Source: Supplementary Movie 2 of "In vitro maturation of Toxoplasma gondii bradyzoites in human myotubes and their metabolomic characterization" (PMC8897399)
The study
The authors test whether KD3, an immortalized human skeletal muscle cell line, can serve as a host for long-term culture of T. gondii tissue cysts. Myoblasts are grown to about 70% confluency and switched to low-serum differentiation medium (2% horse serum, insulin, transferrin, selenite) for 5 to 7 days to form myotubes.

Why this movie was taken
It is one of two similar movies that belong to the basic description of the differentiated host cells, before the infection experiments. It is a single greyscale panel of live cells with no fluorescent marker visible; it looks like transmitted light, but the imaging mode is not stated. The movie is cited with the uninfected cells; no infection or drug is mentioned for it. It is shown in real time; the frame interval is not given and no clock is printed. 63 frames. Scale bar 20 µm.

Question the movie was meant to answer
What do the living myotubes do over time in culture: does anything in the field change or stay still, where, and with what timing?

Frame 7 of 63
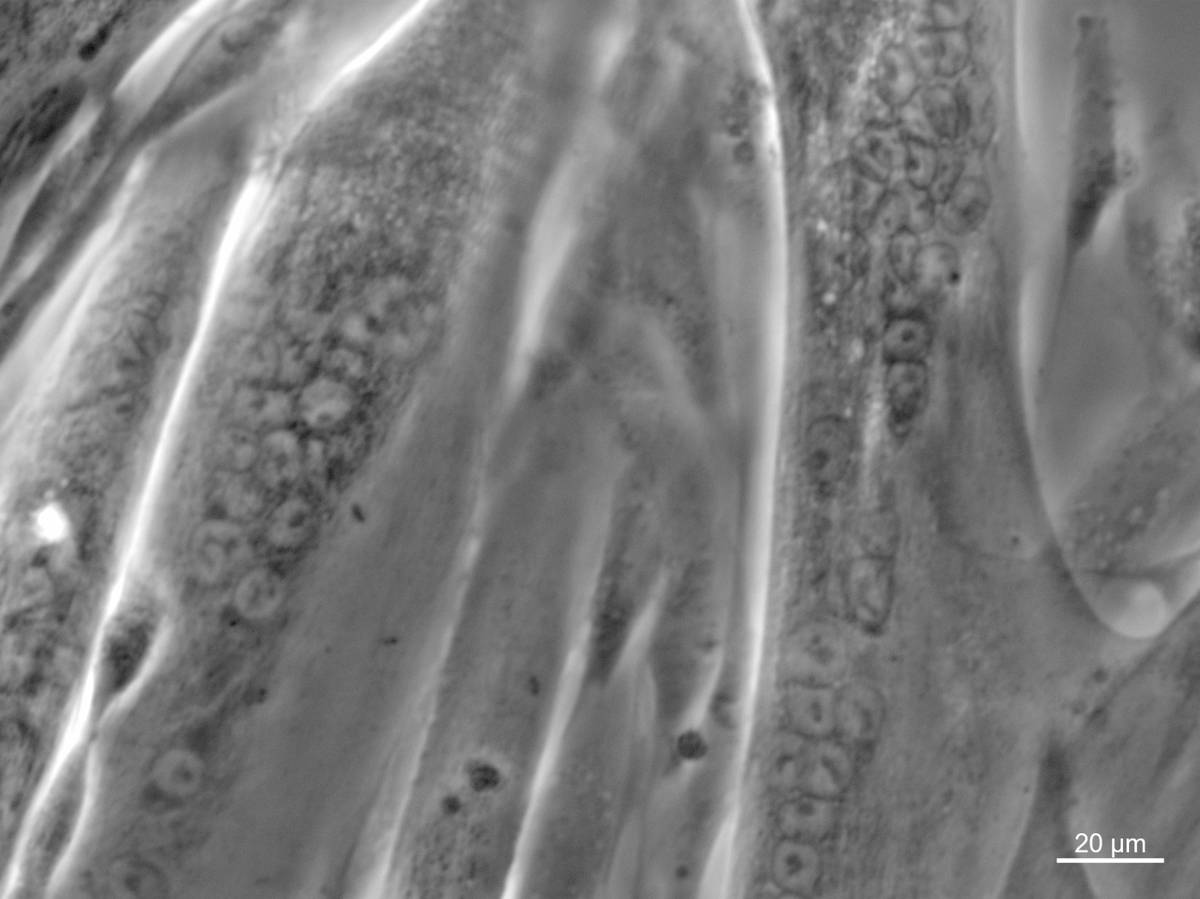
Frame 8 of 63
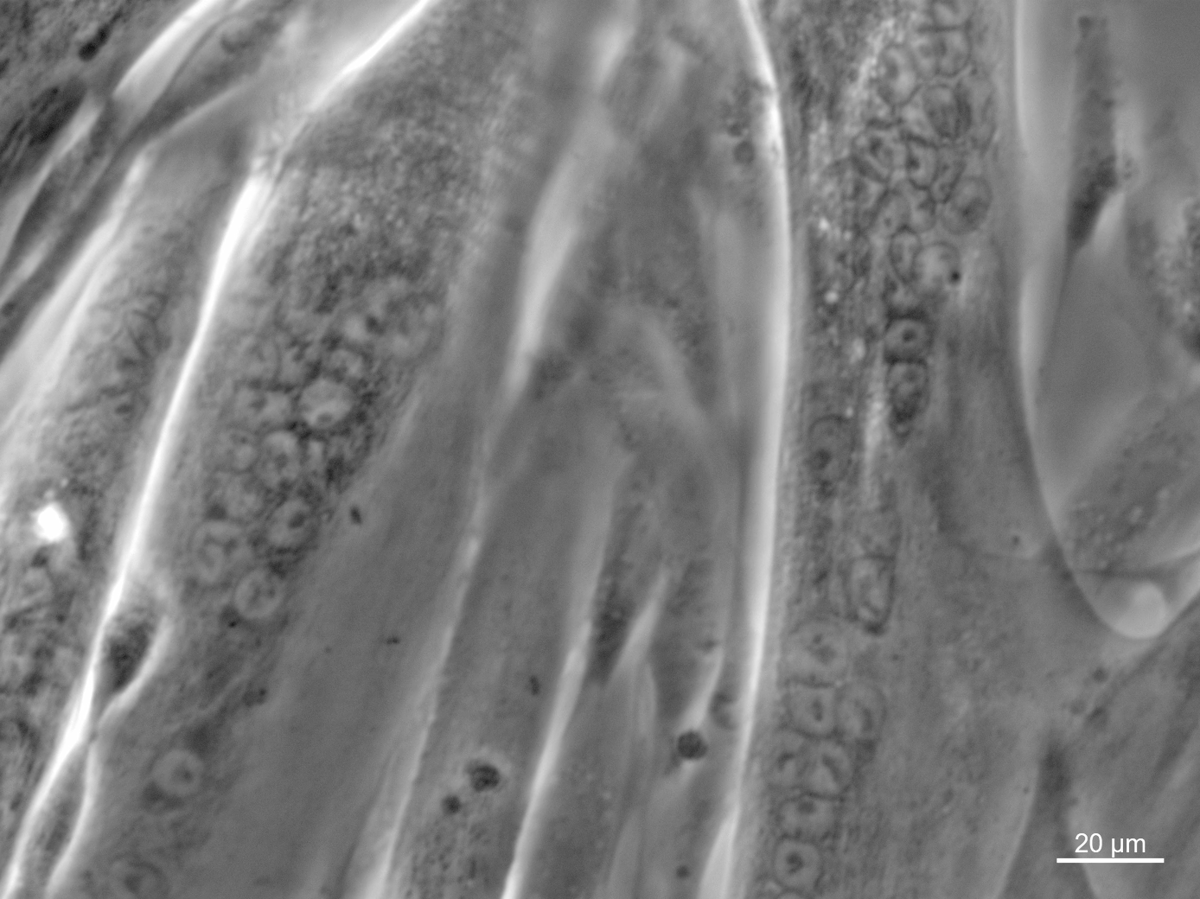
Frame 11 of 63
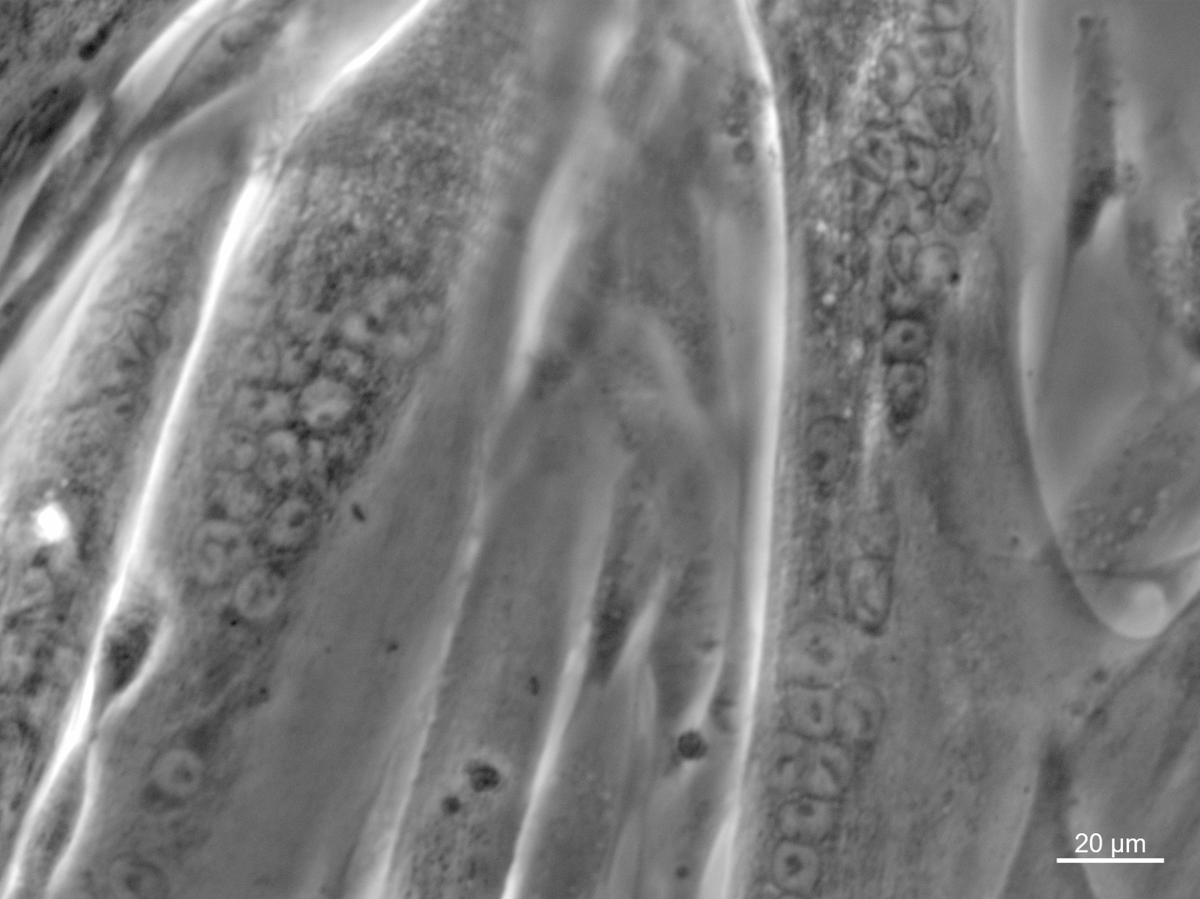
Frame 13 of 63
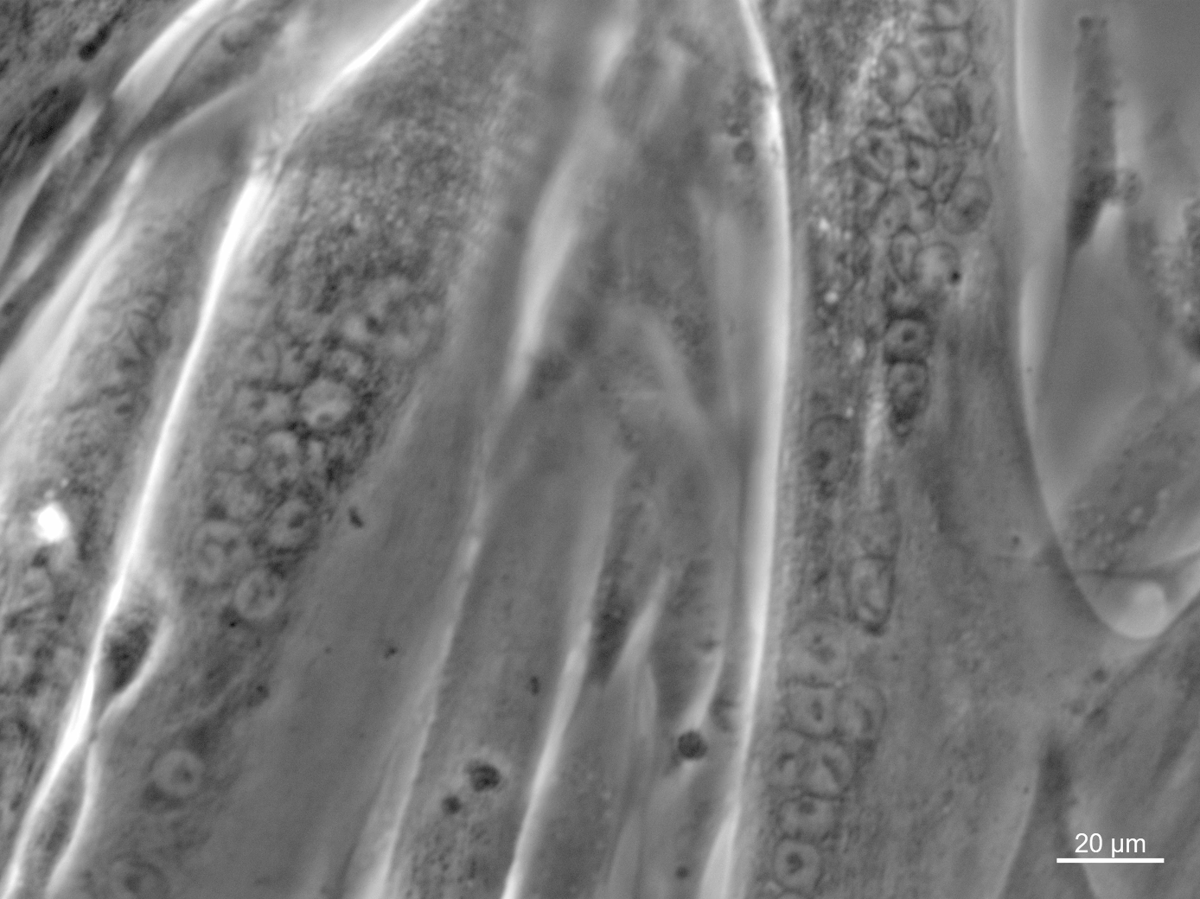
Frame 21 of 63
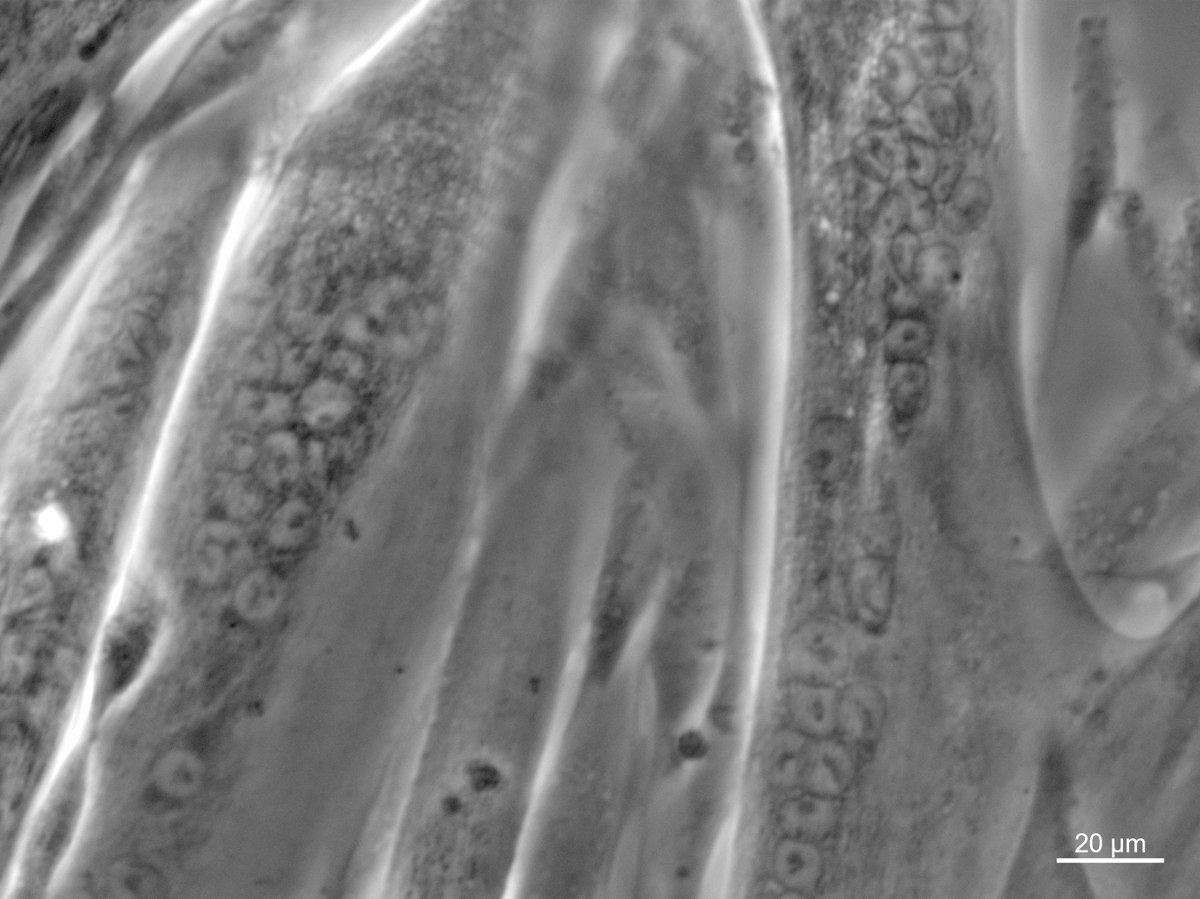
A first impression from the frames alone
Two separated myotubes twitch in the same frames and scale up and down together. Every twitch listed in the notes appears in both myotubes in the same frame, while the cells between them move by less than 0.05 µm. Size is also shared. The weakest event (frame 27) is weak in both, and the strongest (frame 59: 1.5 µm at the flank, 1.2 µm shortening on the left) is strongest in both. The ratio of left shortening to right flank movement stays near 0.4 to 0.8 and seems to rise with twitch size (about 0.5 at frames 17 and 22, about 0.75 to 0.8 at 25, 32 and 59). Independent spontaneous calcium release in two syncytia would give neither shared timing nor shared size. Inference: they may be branches of one syncytium joined outside the field, be electrically coupled, or share an out-of-view anchor pulled by one contracting cell. The ratio may rise because a bowed edge moves less per unit of tension as it straightens.

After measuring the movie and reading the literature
Two separate-looking muscle cells twitch in step
In one movie of human muscle cells, all 13 twitches counted in one myotube were matched in the same frame by a second, separate-looking myotube, and a second movie shows the same for 11 of 12; the two may well be joined outside the picture, but that join was not seen.

What joins the two myotubes is untested: the movie shows no junction, no calcium or voltage, and has no known frame interval. What can be tested is whether they move together, and they do. Cultured human KD3 muscle cells twitch spontaneously, as the paper says. Motion tracking, checked on a known shift, finds 13 twitches of the right myotube in Movie 2. All 13 are accompanied by left shortening in the same frame, and all 13 left peaks by right movement; 12 peak in exactly the same frame, and one left peak comes a frame later. Sizes agree across the 13 (r = 0.99), and over all frames r = 0.989 against 0.27 for the best shifted trace. The cells between and far left move at most 0.05 µm and the scale bar not at all. Their minute motion does follow the twitches, at under 2% of the flank's.

Movie 1, one further pair, repeats this for 11 of 12 twitches. In the twelfth (frame 57) left motion is below threshold. It may be the same culture.

Counting each twitch once changed my view of the reader's ratio. At peaks it averages 0.69 and rises with twitch size (P = 0.004; Movie 1 P = 0.02), which pooled frames had hidden. Baseline error at small twitches may contribute. The straightening-edge explanation was not tested. Shared size itself is weaker evidence than shared timing, because twitches last only a few frames and sampling at arbitrary phase would scale both traces together.

The left myotube is not simply dragged: its top moves down while its lower part moves up. The right one is mostly carried sideways with no clear contraction centre in view, so partial passivity stays open. No lag was established.

The likeliest account is ordinary. One field in Fig. 1A shows KD3 myotubes as branched sheets over a few hundred µm, larger than this 224 µm view. Two arms of one syncytium, or partly fused cells, would behave this way. Separate cells coupled by gap junctions, or a shared anchor, remain possible.

No passage on synchrony was found in the paper or supplements searched. The nearest opened paper, PMC5095645, reports near-synchronous spikes in rat myotubes and offers fusion, branching or coupling as causes; PMC6190753 reports culture-wide synchrony. What is left as new is the optical, paired-size record in two pairs of human myotubes. A wider field would show whether the arms join.

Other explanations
1. Shared anchor or passive pull (about 13%). For: would give zero lag and proportional size; the right myotube is mostly carried left and down with no clear contraction centre in view, so it may be partly passive. Against: the left shortens locally, top down and lower part up, where a pull from the top would stretch it; cells between barely move.
2. Separate myotubes coupled by gap junctions, directly or via intervening cells (about 12%). For: electrical interconnection in cultured myotubes is reported (PMC5095645). Against: nothing specific; untested.
3. Common external drive such as field stimulation, light or medium shock (about 4%). For: simultaneity. Against: no stimulation found in the passages read; text calls contraction spontaneous; irregular intervals. Still far-left cells count little, as they may not be contractile.
4. Artefact: stage shake, focus, repeated frames (<1%). Against: scale bar and six control ROIs; no zero frame difference. The shift is visible by eye between frames 58 and 59.
5. Independent coincidence (<1%). Against: circular-shift maximum 0.27 vs 0.989.

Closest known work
Nearest: PMC5095645 (opened by passages). Rat primary myotubes on electrodes, neuron-free; near-synchronous spontaneous spikes, attributed to incompletely fused, electrically connected or branched myotubes, which the authors do not discriminate. Same: synchrony and the candidate causes. Left as new: optical displacement of two visibly separate human KD3 myotubes with paired amplitudes, including a ratio that rises with twitch size.
PMC6190753 (opened by passages): primary muscle culture on a high-density array; synchronised spikes across the chip with maturation in all 9 cultures. Same: culture-wide synchrony. Differs: electrical, larger scale.
PMC10777055 (opened by passages): KD3 protocol; no match for contraction or synchrony.
PMC10427763 (opened by passages): optogenetic contractility; no synchrony passage found.
PMC4672046 (abstract opening only): spontaneously contracting stem-cell-derived human myotubes; synchrony not mentioned there.

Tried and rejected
I first rejected the rising ratio on pooled frames (Spearman 0.30, P = 0.17); counting each twitch once reversed that (0.74, P = 0.004 in Movie 2; 0.64, P = 0.02 in Movie 1). Baseline error at small twitches could still contribute.
Left-right lag: onset ratios 0.53-0.68 vs decay 0.73-0.99, P = 0.057, lag t = 1.7; similar differences inside the right myotube; not significant in Movie 1. Not established.
Independent left-only twitches: none; 0 of 13 left peaks in Movie 2 and 0 of 12 in Movie 1 lack right motion.
Contraction centre in the right myotube of Movie 2: not clear; strain map noisy at the bright edge.
First tracker gave no output. Frame interval not recoverable from the PNG frames.

